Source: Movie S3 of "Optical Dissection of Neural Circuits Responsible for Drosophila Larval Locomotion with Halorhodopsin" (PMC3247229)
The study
The authors express halorhodopsin (eNpHR-YFP), a chloride pump driven by yellow light that silences neurons, in chosen neurons of Drosophila larvae, and test how light affects crawling.

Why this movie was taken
It is part of testing the tool over minutes. A freely moving third-instar larva, fed the chromophore all-trans retinal, carries eNpHR in motor neurons (OK6-Gal4). The whole body is lit continuously with yellow light (540–580 nm, mercury lamp) and blue light (470 nm LED, from the side); blue is reported to convert inactive halorhodopsin back to its active form. It is a greyscale view through a stereomicroscope; no fluorescent signal is measured. Capture was at 30 frames per second, but many frames in the file are repeats. The caption names sections after 2 min and after 5 min of stimulation, so the film is probably not continuous; where sections begin and when the lights are on is unsure. No clock or scale bar is visible in the frames checked.

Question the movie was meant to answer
How does the larva behave, in posture and movement, during minutes of combined yellow and blue light?

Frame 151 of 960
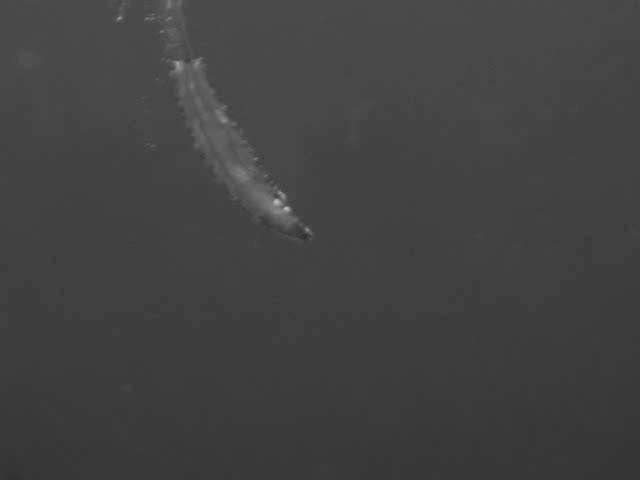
The Drosophila larva crawls by passing a wave of muscle contraction from tail to head, segment by segment. Central circuits in the ventral nerve cord time the bursts of motor neurons, whose glutamatergic synapses drive the body-wall muscles; the muscles squeeze a fluid-filled body, so posture reports the balance between muscle tone and internal pressure. Here OK6-Gal4 puts halorhodopsin in the motor neurons. Under yellow light the pump should load them with chloride, hyperpolarize them and cut muscle drive, while blue light is meant to rescue pumps that fall inactive. The test is whether this silencing holds for minutes.

In this frame the larva is long, slender and gently curved, narrowing to a dark-tipped end that is probably the head with its mouth hooks. Paired lines along the body are probably the tracheal trunks, and the serrated margins reflect its folded, segmented cuticle. The paired bright points at the other end may be the posterior spiracles, with the fainter strip beyond perhaps a crawling track. This extended shape shows no obvious whole-body contraction or collapse and resembles a crawling larva, but one still frame cannot show whether a wave is running or whether the motor neurons are silenced, and the light state is unknown.

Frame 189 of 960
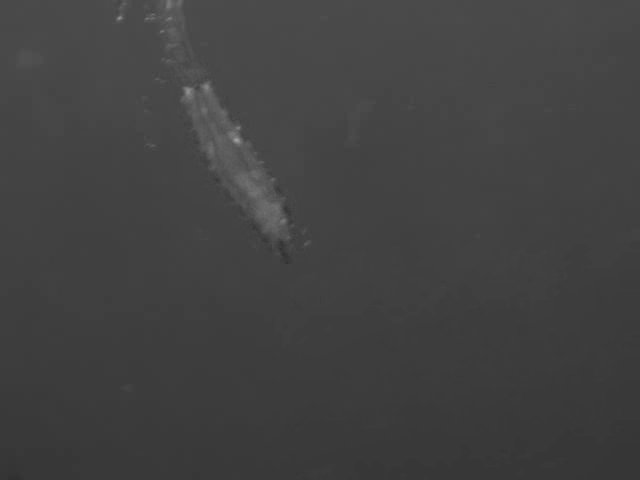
The larva's motor system is working: after a brief rest a contraction wave starts at the tail, runs to the head, and ends with the head being re-aimed. The tail is pulled forward while the dark tip stays put, shortening the body by about a tenth. Folds then bulge in turn along one flank, from the posterior segments through mid-body toward the head, in about 0.7 s of film time. As they approach the front, the tip comes off its spot, leaving small marks on the substrate, swings into line with the body and begins to reach forward. The bunched folds on the inner side of the bend behind the head flatten as it swings, so the earlier bend probably came from stronger anterior contraction on that side, now released.

The tip leading and the track lengthening behind the trailing bright points strengthen the earlier head and tail assignments. The tail gains about a seventh of a body length. Motor neurons are driving muscle in sequence, and neither the larva nor the substrate brightens as they do when light comes on in the study's companion film of light-induced immobility (Movie S1). This is therefore probably crawling before the yellow light.

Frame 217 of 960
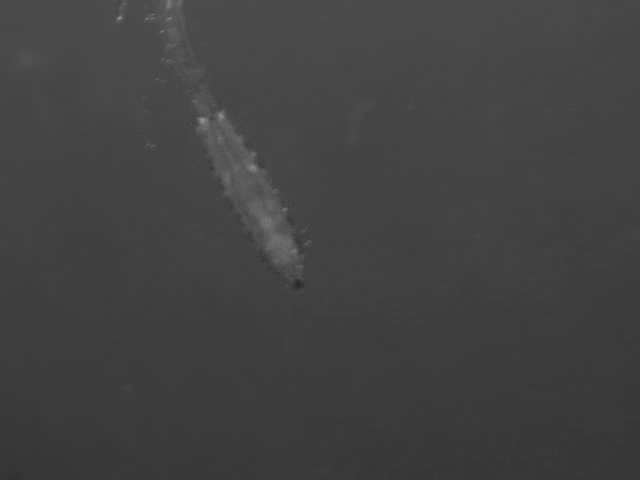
The larva keeps crawling, passing a second wave of contraction from tail to head. The head first pushes forward quickly and then holds almost still, probably anchored by its mouth hooks, while the tail is drawn up behind it and the body shortens again. The tail then nearly stops. Bulging folds appear on one flank of the posterior segments, then mid-body, then just behind the head, whose tip blunts as if it is being drawn in before it moves forward again. The forward motion of the body wall sweeps along in the same order, as expected if motor neurons in successive segments are recruited in turn.

The tail gains about a sixth of a body length, leaving more track behind it, while the head gains less because its next thrust has only begun. The straight, tapered body shows neither paralysis nor lasting contraction. With no brightening of larva or substrate to mark light onset, this looks like normal crawling before silencing.

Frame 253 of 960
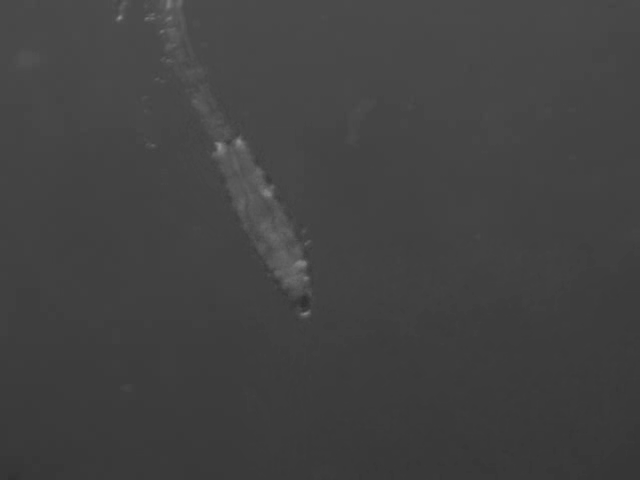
The larva completes another forward stride, with its clearest contraction wave yet. The head thrusts forward quickly, lengthening the body and drawing the tail a little way after it, then the tip holds nearly still, probably gripping with its mouth hooks. During the pause that follows, the tail slides back by about 4% of a body length, probably elastic recoil with the posterior muscles relaxed. The tail then jumps forward and stops. Bulging folds along one flank stand out first in the posterior segments, then in mid-body, and finally just behind the head, whose tip starts to advance again.

This tail-to-head sequence takes about 0.7 s of film time and probably marks successive segments shortening as the ventral nerve cord recruits their motor neurons in turn, while segments behind relax. The tail ends about a seventh of a body length ahead.

Motor neurons are therefore still firing strongly enough, and in order, to propagate a wave. The tail pulls so far come about 0.9 to 1.4 s apart, close to the 1.07 s strides measured in other third-instar larvae [PMC9199175], so the film probably plays near real speed. Nothing in the larva or substrate yet brightens as it would at light onset.

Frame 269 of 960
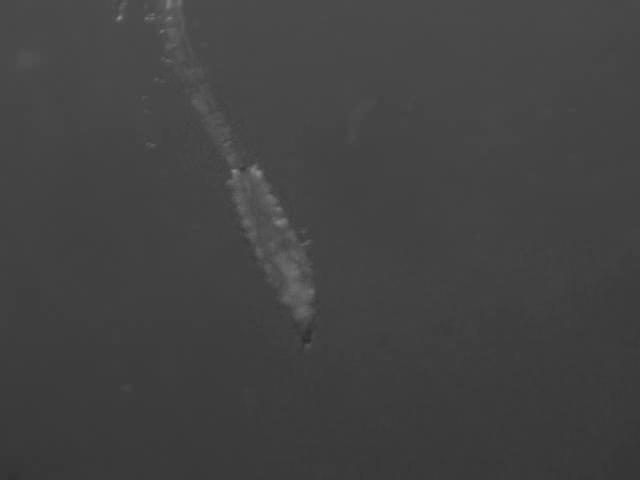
The larva finishes the wave that had reached the front of its body and starts the next stride from the tail. The folds just behind the head flatten as the head thrusts out, carrying the dark tip forward and leaving the body slightly longer and more slender. This probably reflects anterior muscles relaxing while internal pressure pushes the head out. The tip then almost stops, presumably anchored by the mouth hooks. The tail, which had only crept until then, is drawn forward faster, and the margins of the posterior half become more deeply serrated on both sides as those segments shorten, cutting body length by about a tenth from its peak.

One bright flank bulge keeps nearly the same distance from the tail, so it is a body fold rather than a travelling wave. Head and tail each gain about a sixth of a body length. One wave following another so promptly shows that motor neurons still deliver ordered drive on both sides. In the last few frames the substrate ahead of the larva and then the body begin to brighten slightly, which may be the stimulating light arriving; movement has not yet slackened.

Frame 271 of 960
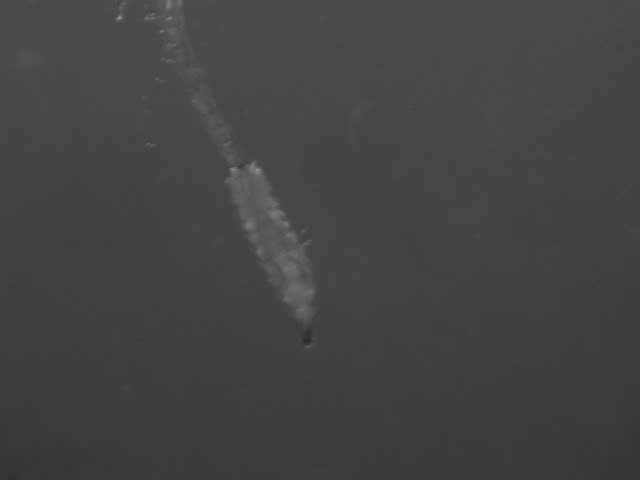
The stimulating light probably comes on about now, and the larva's forward pull on the tail stops at once. The larva and the substrate around it brighten together, as they do when light comes on in the study's companion film of light-induced immobility (Movie S1). The film's coding may blur the exact frame of onset. At the same moment the rear of the body eases back by about a percent of its length, while the dark head tip barely moves, so the body is marginally longer. The deep folds along the posterior half look flatter on one flank.

The new contraction wave had reached only about mid-body. If halorhodopsin is now loading the motor neurons with chloride, they would stop exciting the contracted posterior segments, which would begin to relax without the wave passing on. New front lighting also weakens the shadows between folds, so the backward slip is better evidence of relaxation than their fading. Two frames less than a tenth of a second apart cannot yet separate lost drive from the recoil seen in an earlier pause, and posture is otherwise unchanged.

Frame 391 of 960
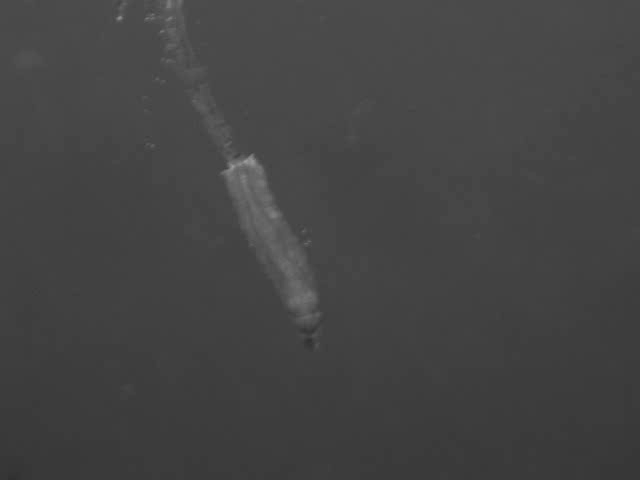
The larva stops crawling in mid-stride and its body wall relaxes, as expected if halorhodopsin is now silencing the motor neurons. The change is over in about 0.3 s of film time: the posterior half slides back, taking the tail about 4% of a body length behind its furthest point, and the head tip edges about 1% forward. The contracted rear thus lengthens again while rings open out behind the head. Posture then holds almost unchanged for more than three seconds, with no new wave, head swing or tail pull. The larva and substrate stay brighter than during crawling, so the light is probably still on.

With chloride loading hyperpolarizing the motor neurons, less glutamate would reach the muscles, and body-wall elasticity and internal pressure would probably stretch the slackened segments back out. The folds along both flanks smooth out and the paired tracheal trunks show more clearly, though the added light contributes to that.

A slip of similar size occurred in an earlier pause, so the slip alone does not show silencing. Here it undid a wave that had reached only mid-body, and no wave crossed the anterior half and no stride followed. With the coincident brightening, that favours light-driven loss of motor drive over a voluntary pause.

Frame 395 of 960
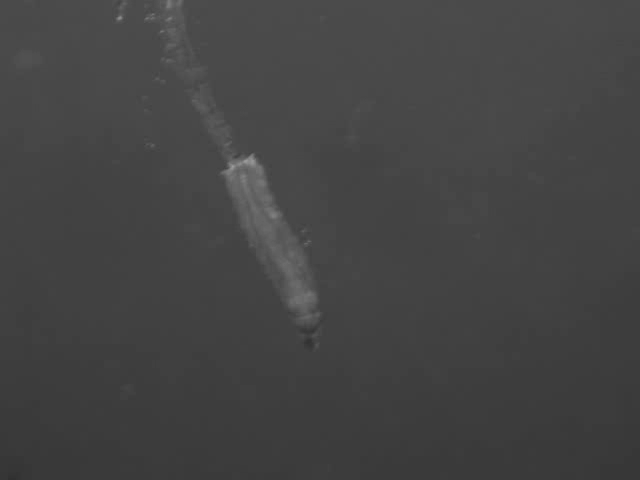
The larva stays still in the same slackened, extended posture: the tail keeps its place at the end of the track, the dark head tip does not advance or swing, and no new folds form along the flanks. Its body-wall muscles therefore show no renewed shortening that would signal returning motor neuron drive. The larva and substrate keep their raised brightness, so the light is probably still on.

This fits continued silencing by halorhodopsin, but adds little weight to it. The interval is only about 0.13 s if the film is continuous, shorter than the quiet phases seen earlier between head thrust and tail pull. A voluntary pause would look the same. The useful tests, still to come, are whether the stillness continues and whether crawling returns while the light stays on.

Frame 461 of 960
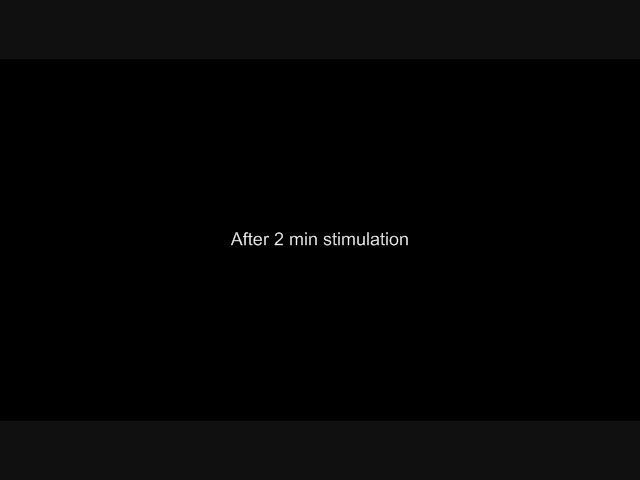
The larva stays motionless and extended until this section ends, so the stillness now far outlasts a normal pause in its crawling. The tail stays at the end of its track, the head tip neither advances nor swings, and no wave runs along the flanks. Counting from the early relaxation, it has been still for about six seconds of film time, roughly five earlier strides, while larva and substrate kept the raised brightness that began as it stopped. This strengthens the case for sustained loss of motor neuron drive: a voluntary pause would probably have been broken by a head sweep or a new stride.

The caption "After 2 min stimulation" now replaces the larva. It supports the reading that the brightening at the abrupt stop was light onset. The card also marks a jump in time, so the intervening minutes are unseen. The next footage should test whether pumping still holds the motor neurons silent: continued limpness would support that, whereas returning waves would suggest fading inhibition.

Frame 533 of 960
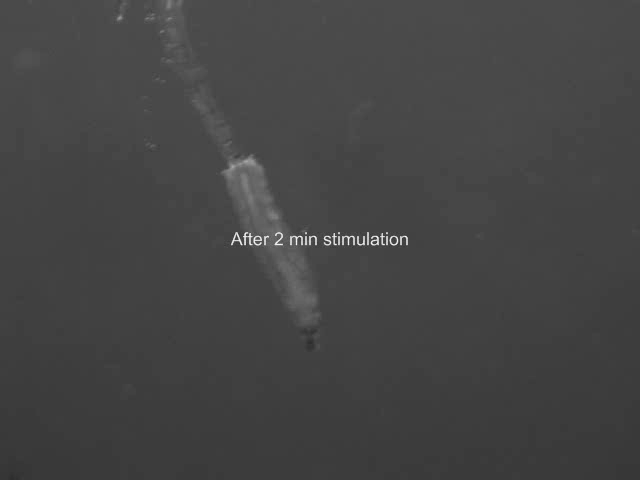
The larva returns about two minutes into stimulation, according to the caption, in a posture that fits continued loss of motor drive: straight, tapered toward the dark head tip, with no head bend and no obvious constriction or bunched segments marking a contraction wave. Its broad, blunt tail still sits directly at the end of the track. Tail, head tip and rings behind the head lie almost exactly where they did before the gap, the tip within about 1% of a body length, although the caption still crosses mid-body.

At the earlier pace of about a sixth of a body length per stride, two minutes of crawling would have carried it out of view, so the larva has almost certainly made no net progress. The substrate is as bright as after the stop, so the light is probably still on. The pump is therefore probably still holding the motor neurons hyperpolarized, perhaps helped by blue light reactivating inactive pumps, though nothing here separates the two lights' roles.

One still posture cannot exclude a pause between strides or small movements in the unseen minutes; the coming frames must show whether movement has returned.

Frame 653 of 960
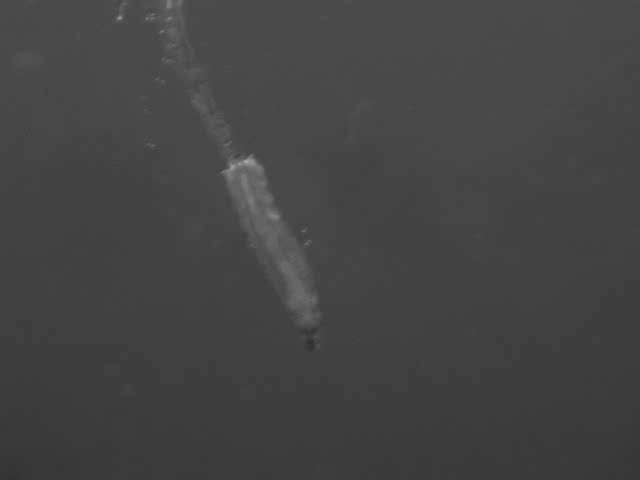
The larva stays immobile, which settles the doubt left by the single posture: about two minutes into stimulation, by the caption, crawling has not returned. The blunt tail keeps its place at the end of the track and the dark head tip neither sweeps nor reaches. Shallow folds remain along one flank of the posterior half, so the cuticle is not fully smooth, but they stay fixed and do not travel forward as a contraction wave would. The stillness lasts about four seconds of film time, three to four earlier strides.

This supports continued motor neuron silencing: central circuits could still be producing rhythm, but too little drive would reach the muscles to show it. The straight posture argues against strong whole-body contraction, although low steady tone could go unseen. Without a yellow-only comparison or a view of recovery in the dark, blue light's contribution and reversibility remain untested here.

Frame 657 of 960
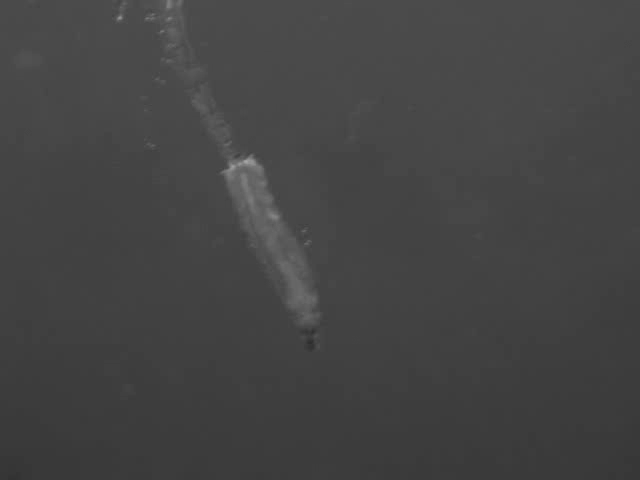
The larva does not move over this interval: the tail stays at the end of its track, the dark head tip keeps its position and heading, and the shallow folds on the posterior flank neither deepen nor shift forward. Its body-wall muscles therefore show no new shortening, as expected if halorhodopsin still holds the motor neurons below the drive needed to start a stride.

The interval adds almost nothing to the case for silencing, since it lasts only about 0.13 s if the film is continuous, less than a normal gap between head thrust and tail pull. It does show no twitch or partial wave of the kind that fading inhibition might produce.

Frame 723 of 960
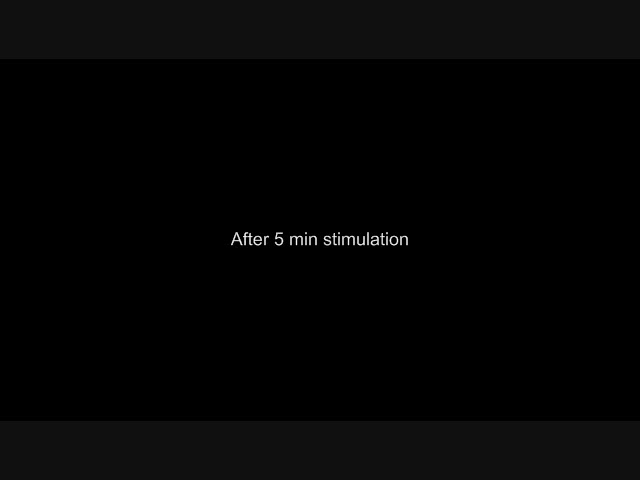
The larva stays immobile to the end of the section labelled two minutes, with no sign that its motor neurons are escaping inhibition. The tail remains at the end of its track, the head tip holds its heading, and the same shallow folds stay fixed on the posterior flank. The body also keeps its place beside small marks on the substrate, so neither crawling nor slow creeping resumes. This section now spans several earlier strides, though repeated frames make its duration uncertain.

The caption then jumps to five minutes, leaving roughly three minutes unseen. That gap matters because halorhodopsin is known to fall gradually into an inactive state under sustained yellow light, and blue light can restore it. If enough pumps stay active, the larva should reappear limp near the end of this track; a longer track, head sweeps or partial waves would suggest that drive has returned. Even continued stillness could not, without a yellow-only comparison, be credited to blue light.

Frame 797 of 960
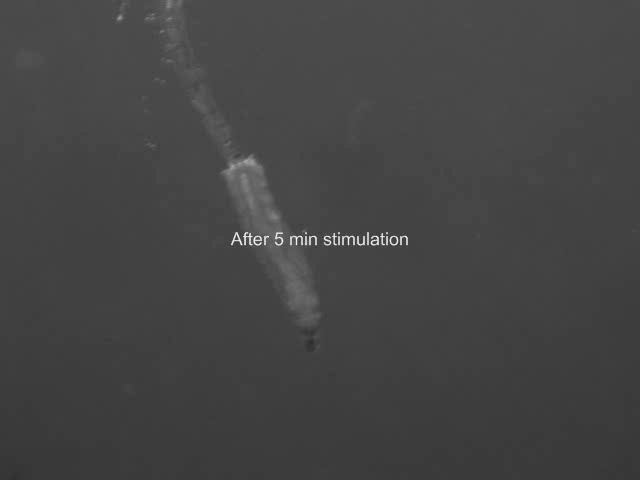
The larva reappears, about five minutes into stimulation by the caption, in a posture that still fits weak motor neuron drive. It lies extended and nearly straight, with no segment bunched by a contraction wave. Its broad, blunt tail sits directly at the end of the track, and the narrow dark head tip protrudes, turned only slightly from the body axis, with no obvious head sweep or retraction. Tail and head lie almost exactly where they did at two minutes, so the larva has made no net progress during the unseen minutes, although it could have moved and settled back.

Enough halorhodopsin probably remains active to hold the motor neurons below the drive needed for crawling, although accumulated synaptic or muscle fatigue could also contribute by now. A bright bulge on the posterior flank, present in the same place at two minutes, is probably a fixed fold. One posture cannot exclude a pause; the following frames must show whether any movement has returned.

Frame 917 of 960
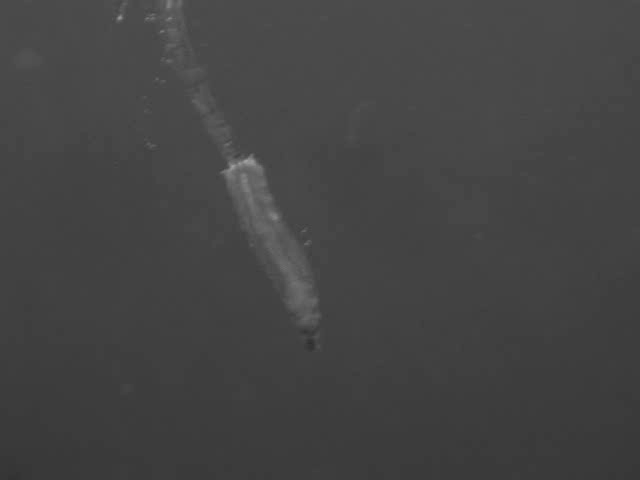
The larva stays immobile, which settles the question left by the single posture: about five minutes into stimulation, by the caption, crawling has not returned. The blunt tail keeps its place at the end of the track, the dark head tip neither reaches, sweeps nor draws in, and the bright bulge on the posterior flank stays put, confirming a fixed fold rather than a wave. The stillness again lasts about four seconds of film time, three to four earlier strides.

The small substrate marks beside mid-body are the same ones seen at two minutes. Against them, tail and head tip have shifted by well under 1% of a body length, so the larva has not travelled, even off camera, unless it returned to the same spot.

Halorhodopsin is probably still hyperpolarizing the motor neurons enough to keep muscle drive below that needed for a stride, as expected if blue light keeps restoring inactive pumps. Without recovery in the dark, however, fatigue or damage from prolonged light could look the same.

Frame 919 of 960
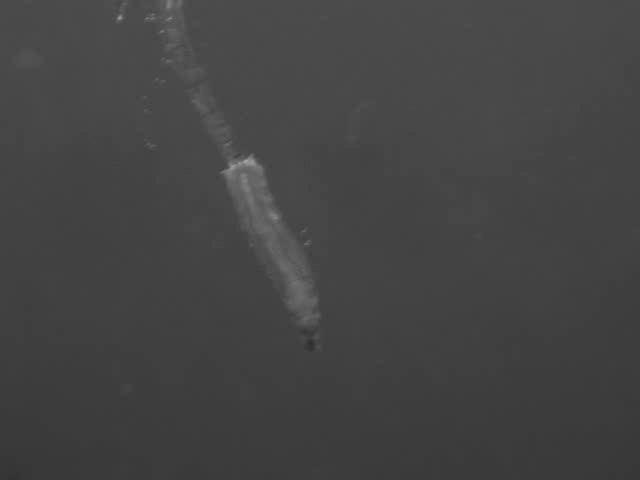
The larva does not move over this interval: the tail stays at the end of its track, the dark head tip holds its position and heading, and the fixed fold on the posterior flank is unchanged beside the same marks on the substrate. Its body-wall muscles show no new shortening, so motor neuron drive has not visibly returned.

The two frames are under a tenth of a second apart if the film is continuous, far shorter than the quiet phase of a normal stride, and one may largely repeat the other. They therefore add almost nothing to the case for silencing at five minutes, which rests on the longer stillness already seen in this section. Whether active halorhodopsin, fatigue or light damage keeps the larva still remains open.

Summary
The Drosophila larva crawls when ventral nerve cord circuits fire motor neurons segment by segment, so that muscle contraction travels from tail to head against a pressurised body. Times are file times; the early stride rate (one per 0.9–1.4 s) matches the 1.07 s measured in other third-instar larvae [PMC9199175], so sections probably play near real speed. From about 5 to 9 s (frames 151–269), three waves ran from tail to head, each advancing the larva about a sixth of a body length, and a fourth began. At about 9 s (frames 267–273), larva and substrate brightened lastingly, as at light onset in the companion Movie S1. The fourth wave stopped near mid-body, its posterior contraction was undone within about 0.3 s, the tail slipped back about 4% of a body length, and movement ceased. Halorhodopsin probably hyperpolarized the motor neurons, leaving elasticity and internal pressure to re-extend the slack body. The larva stayed still until the caption at about 15 s, and again in the sections labelled 2 min (about 18–24 s) and 5 min (about 27–32 s), without a stride, head sweep or visible twitch.

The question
The movie answers the behavioural question for this larva fairly clearly, but the mechanism only partly. After crawling (frames 151–269), the larva became immobile, straight and extended as the light probably came on, without lasting whole-body contraction. It remained so at 2 min (frames 533–721) and 5 min (frames 797–959). Tail, head tip and neighbouring substrate marks coincide in frames 657 and 919 to well under 1% of a body length, so there was no net travel, although brief movements in the unseen minutes cannot be excluded. Light onset is inferred from the brightening, not labelled. This movie has no yellow-only larva, retinal-free control or dark recovery. In companion films of the same genotype, one larva contracted and crawled again when the brightening ended (Movie S1), and another, titled as resumed locomotion under stimulation, began moving after about 13 s of film time while still bright (Movie S2). These suggest reversible silencing that can fade, but the clips differ in larva and duration, and their light colours are not labelled. Blue light's contribution, and fatigue or damage after minutes, remain unresolved.

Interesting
1. The light seems to have caught a stride midway: the wave stopped near mid-body and its posterior contraction was undone (frames 269–279). Stretched cuticle and internal pressure may have reversed it. A similar tail slip in a pause before the light (frames 223–229) shows that passive recoil also occurs in normal crawling. I am confident of the slip and the aborted wave, less of the cause. Triggering light at defined wave phases while tracking segment lengths would test this.

2. The head tip stayed extended, with the same heading, in every immobile section (frames 391–959). Internal pressure may hold it out without muscle drive, or the mouth hooks may still grip the substrate. The posture is clear; the cause is a guess. Close-up mouth-hook imaging, with muscle calcium imaging during silencing, could separate these.

3. The larva showed no head sweep or backward wave under presumably strong light, although blue light on the head can make larvae crawl backward [PMC7605633]. Sensory and central circuits may still respond without reaching the muscles, or may have adapted. My confidence is low. Calcium imaging in the ventral nerve cord alongside motor nerve recordings, with retinal-free controls, would distinguish these.

